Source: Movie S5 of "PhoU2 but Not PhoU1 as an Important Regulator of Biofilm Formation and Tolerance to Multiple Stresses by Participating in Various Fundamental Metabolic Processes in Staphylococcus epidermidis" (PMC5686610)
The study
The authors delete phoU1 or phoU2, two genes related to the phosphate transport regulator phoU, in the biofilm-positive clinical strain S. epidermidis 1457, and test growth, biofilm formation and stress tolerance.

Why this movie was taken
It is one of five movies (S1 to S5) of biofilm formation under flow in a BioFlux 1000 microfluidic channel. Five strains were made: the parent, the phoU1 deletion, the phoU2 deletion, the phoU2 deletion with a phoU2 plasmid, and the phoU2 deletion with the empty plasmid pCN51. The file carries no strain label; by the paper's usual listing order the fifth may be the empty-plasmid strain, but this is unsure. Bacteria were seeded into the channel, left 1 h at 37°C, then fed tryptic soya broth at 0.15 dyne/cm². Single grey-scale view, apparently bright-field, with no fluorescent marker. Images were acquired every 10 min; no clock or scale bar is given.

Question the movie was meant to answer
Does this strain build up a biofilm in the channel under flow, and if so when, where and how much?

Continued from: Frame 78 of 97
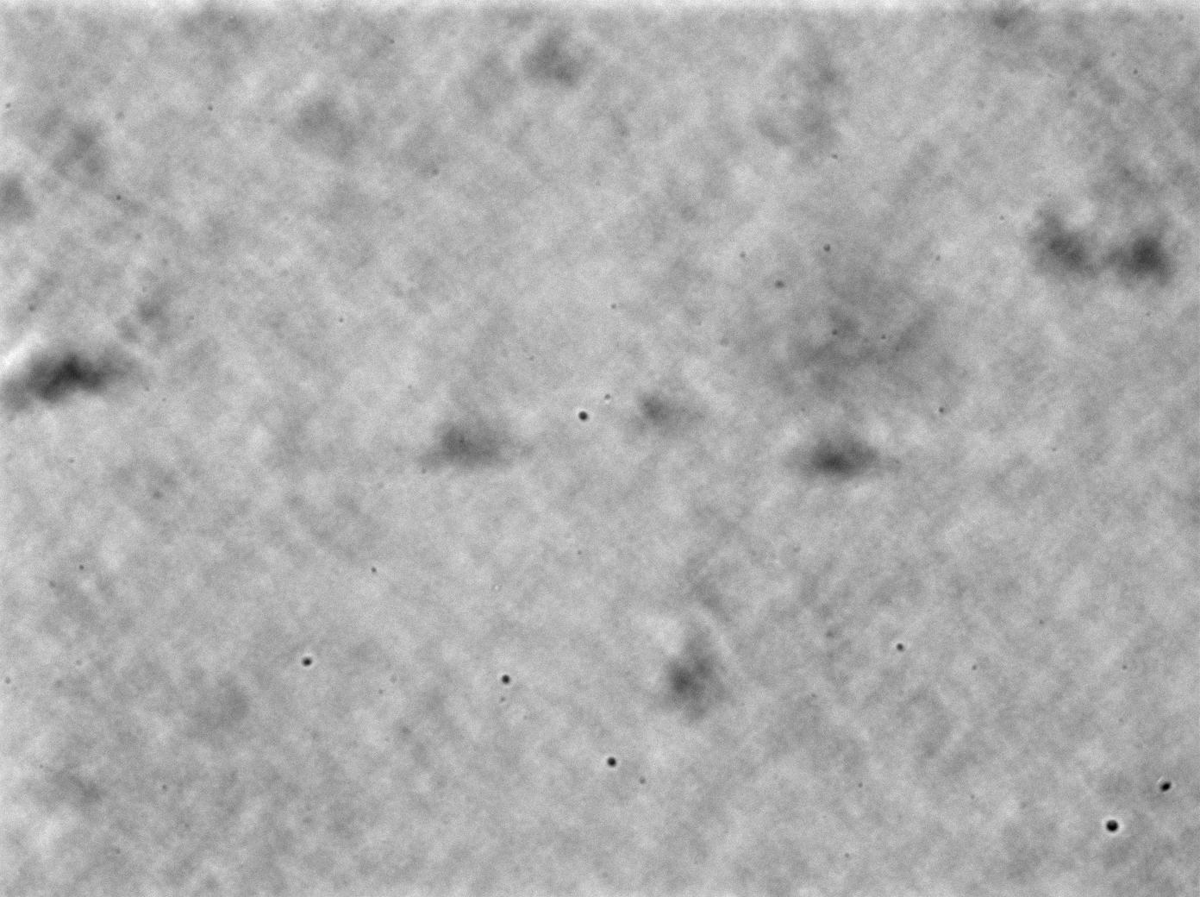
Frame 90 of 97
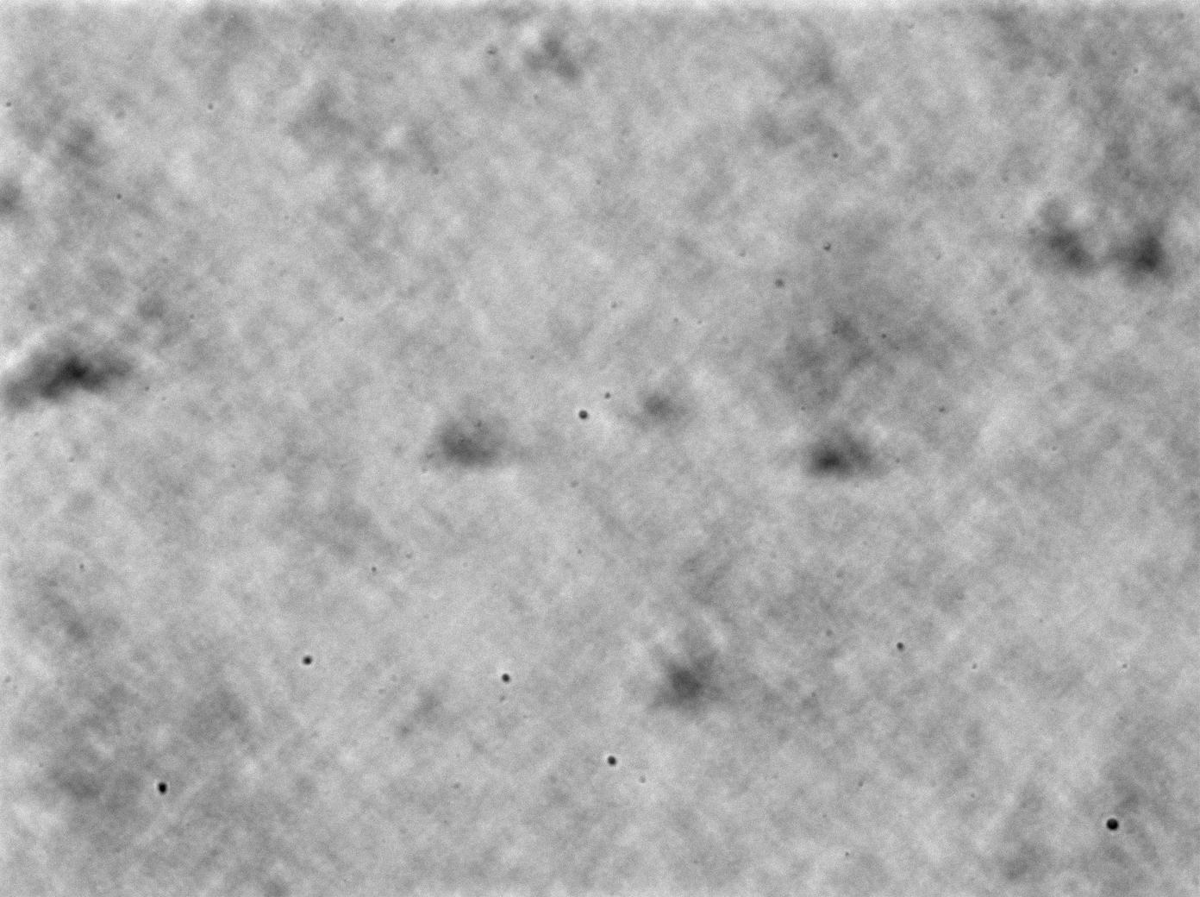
Most established colonies are still holding their biomass without clear net growth, while the far side of the field keeps collecting material. Over two hours the paired, elongated and mid-channel clusters keep their places and nearly their absorbance, and the field as a whole stays about 11% dimmer than before growth. The one beside the large shadow becomes shorter, as if shear trims loose cells while a bound core remains. The colony farthest from the upper wall is the exception: it gains about a quarter and becomes rounder, so the balance between division and loss differs between sites. That supports turnover over complete arrest, though blur could hide growth in depth.

Far from the upper wall, toward the end holding the elongated cluster, a diffuse haze deepens gradually and recurs at the same site, so my view that patches there fail to consolidate needs softening. It is probably a loose film of dividing or captured cocci, far thinner than the older colonies; suspended cells lingering there are an alternative. The dark particle beside the largest speck left within 10 minutes. Another landed within the haze half an hour later and stayed without multiplying.

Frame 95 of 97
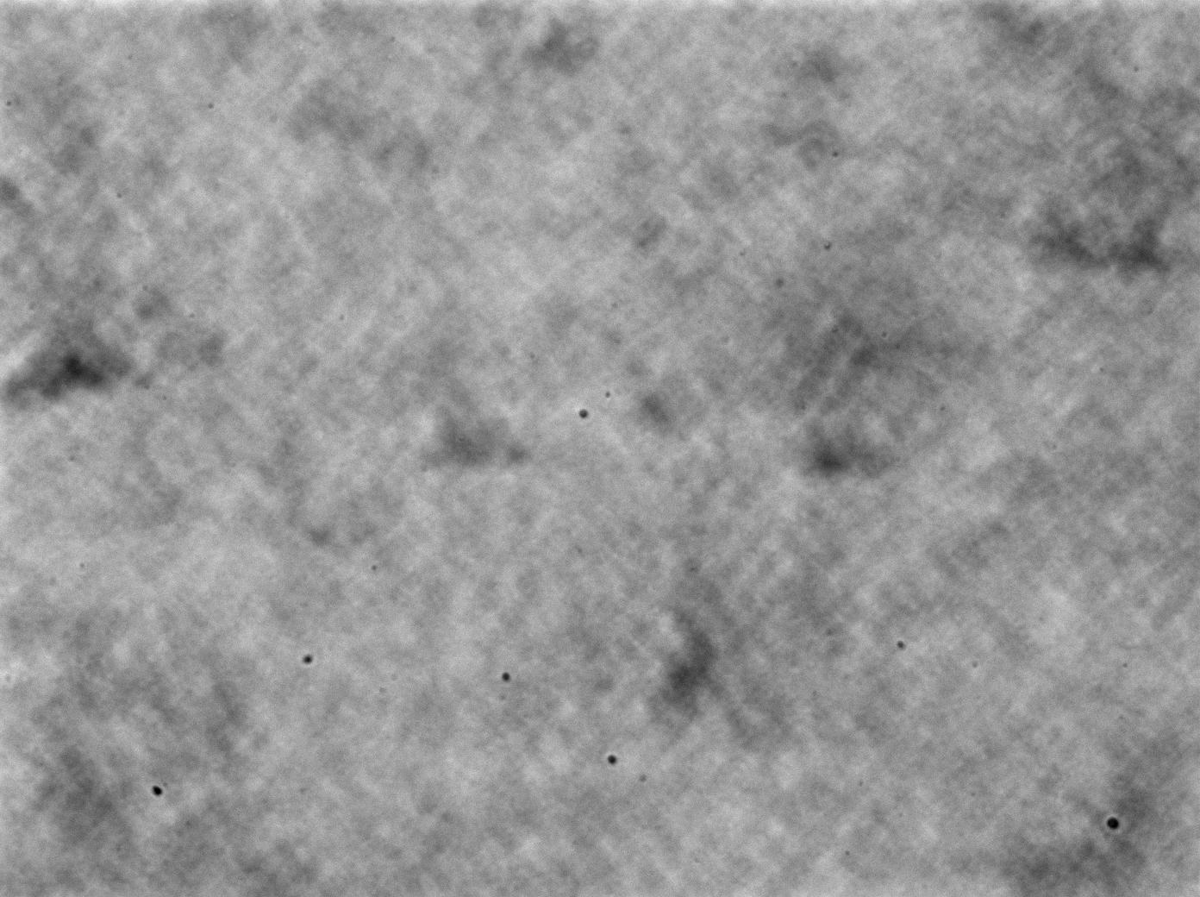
The bacterial load over the whole field rises sharply, while the founding colonies do not gain. Over these 50 minutes the typical loss of light doubles, from about 11% to 23%, nearly all of it in the last half hour. The sharp specks stay in focus, so defocusing is not the cause. The loss is uneven, about 9% in the clearest places and more in the haze far from the upper wall and around the largest sharp speck, so a dimmer lamp could explain only part of it. Division alone would struggle to double all material this quickly. A wave of cells shed upstream, or loose cells settling over the surface, is more likely; a change in flow could bring either, but the movie does not show the flow.

The older colonies turn over beneath this veil. The paired clusters are joined again by a faint bridge that was absent ten minutes earlier, and the larger mid-channel one looks flatter and paler, probably loose cells redistributing around bound cores. The particle in the haze pivots and shifts slightly without multiplying, so it is only loosely anchored. After nearly 16 hours no dense continuous layer has formed.

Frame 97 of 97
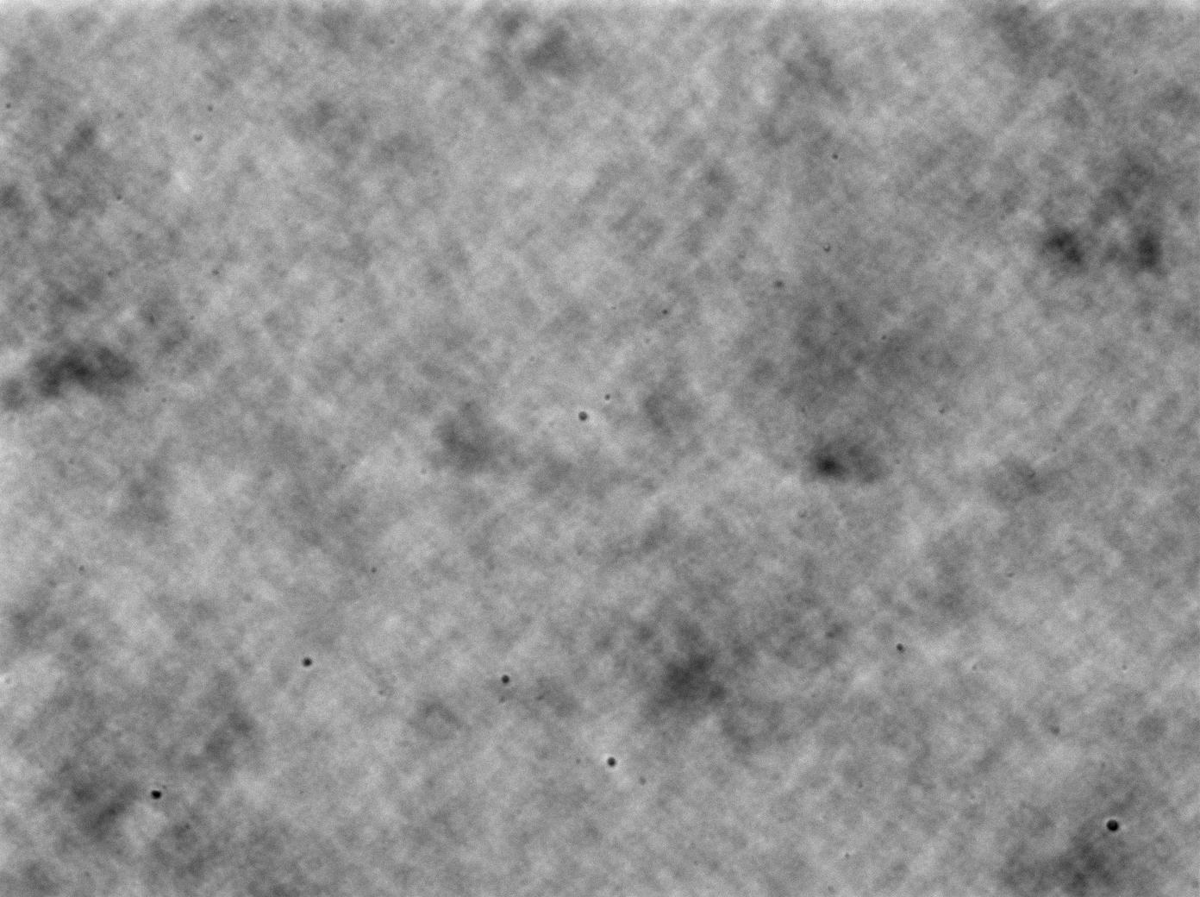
The colonies exchange loose material around cores that stay bound, while the veil over the field reaches its peak and eases slightly. Typical light loss rises to about 26% within ten minutes and falls to 25% in the next, so some of this material is mobile rather than firmly attached. The bridge between the paired clusters is gone, leaving two compact cores, so it was a transient link, probably of weakly held cells or matrix. The colony farthest from the upper wall becomes broader and more diffuse within 10 minutes. That is too fast for division to explain, so its cells probably loosened under shear, or passing clumps were caught. The patches around the largest speck and in the opposite corner persist at their sites, supporting weak attachment there.

At about 16 hours, this strain has formed scattered microcolonies, founded mostly from six to eight hours, under a thin, uneven veil of cells, but no dense continuous biofilm in this view. Whether limited adhesion, slow growth or shedding keeps it sparse, and whether PhoU2 is involved, cannot be decided from this view alone.

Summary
Staphylococcus epidermidis builds biofilm when attached cocci divide and hold their daughters, in strain 1457 mainly through the polysaccharide PIA, faster than shear removes them. Here one small group grew for about 90 minutes, then lost most of its cells within ten minutes and vanished before three hours. The sharp specks never multiplied and are probably inert. From about four hours, blurred patches that did not stay increased sevenfold in two hours, probably cocci shed by a growing source elsewhere and touching an out-of-focus wall without holding. Between six and eight hours scattered microcolonies took hold, one on the spot of the lost group. They thickened until about 11 hours, increasingly slowly, while the whole field dimmed as thin material collected. Until 15 hours most colonies kept constant biomass while their edges rearranged, as if shedding matched gain. In the last hour a thin, uneven veil more than doubled over the whole field within about 40 minutes, too fast for division alone, without a dense layer forming.

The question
The movie answers in part: this strain does accumulate probable biofilm, but late and sparsely. No lasting colony exists at frame 37 (six hours); microcolonies are established by frame 49 and distinct at frame 57 (9 h 20 min): paired ones at one end, an elongated one at the other and several between, at nearly the same sites in frame 90. Areas darkened by more than a quarter cover about 4% of the field at 13 hours and 7% at 15 hours; the rise to about half at the end is mostly the thin veil. In the companion movies, S1 and S2 become opaque over nearly the whole channel by eight to nine hours and then detach, S4 covers about 80% by 13 hours, and S3 never exceeds about 3%. If the movies follow the listing order, the sparse ones are the phoU2 deletion and its empty-plasmid control. That fits the authors' later statement that deleting phoU2, but not phoU1, reduced growth and biofilm (PMC7326077). The files carry no strain labels and each shows one channel, so the match is an inference.

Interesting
First, an early group grew and was shed, and lasting colonies came only after arriving cells multiplied. The problem may be retention rather than supply, and the founders may be progeny shed upstream rather than the cocci originally seeded here. Confidence is low to moderate, since slow-growing seeded cells remain possible. Imaging upstream, or seeding a fluorescent strain and supplying a differently labelled one later, would separate these.

Second, compact cores persist while edges and bridges come and go within 10 to 20 minutes. This suggests a firmly bound centre under a weakly held periphery, with shedding limiting size. Confidence in the rearrangement is moderate, in the mechanism low. Counting cells in the outflow, staining PIA and extracellular DNA, and varying shear would test it.

Third, most transient patches share one size of blur, and the colonies stand at similar blur, so the bacteria probably live on one wall away from the focal plane, and the clean look of the sharp plane says little about them. Confidence is moderate. S4, at the same image size, shows in-focus cocci gathering into clusters; a confocal stack of labelled cells would settle it here.

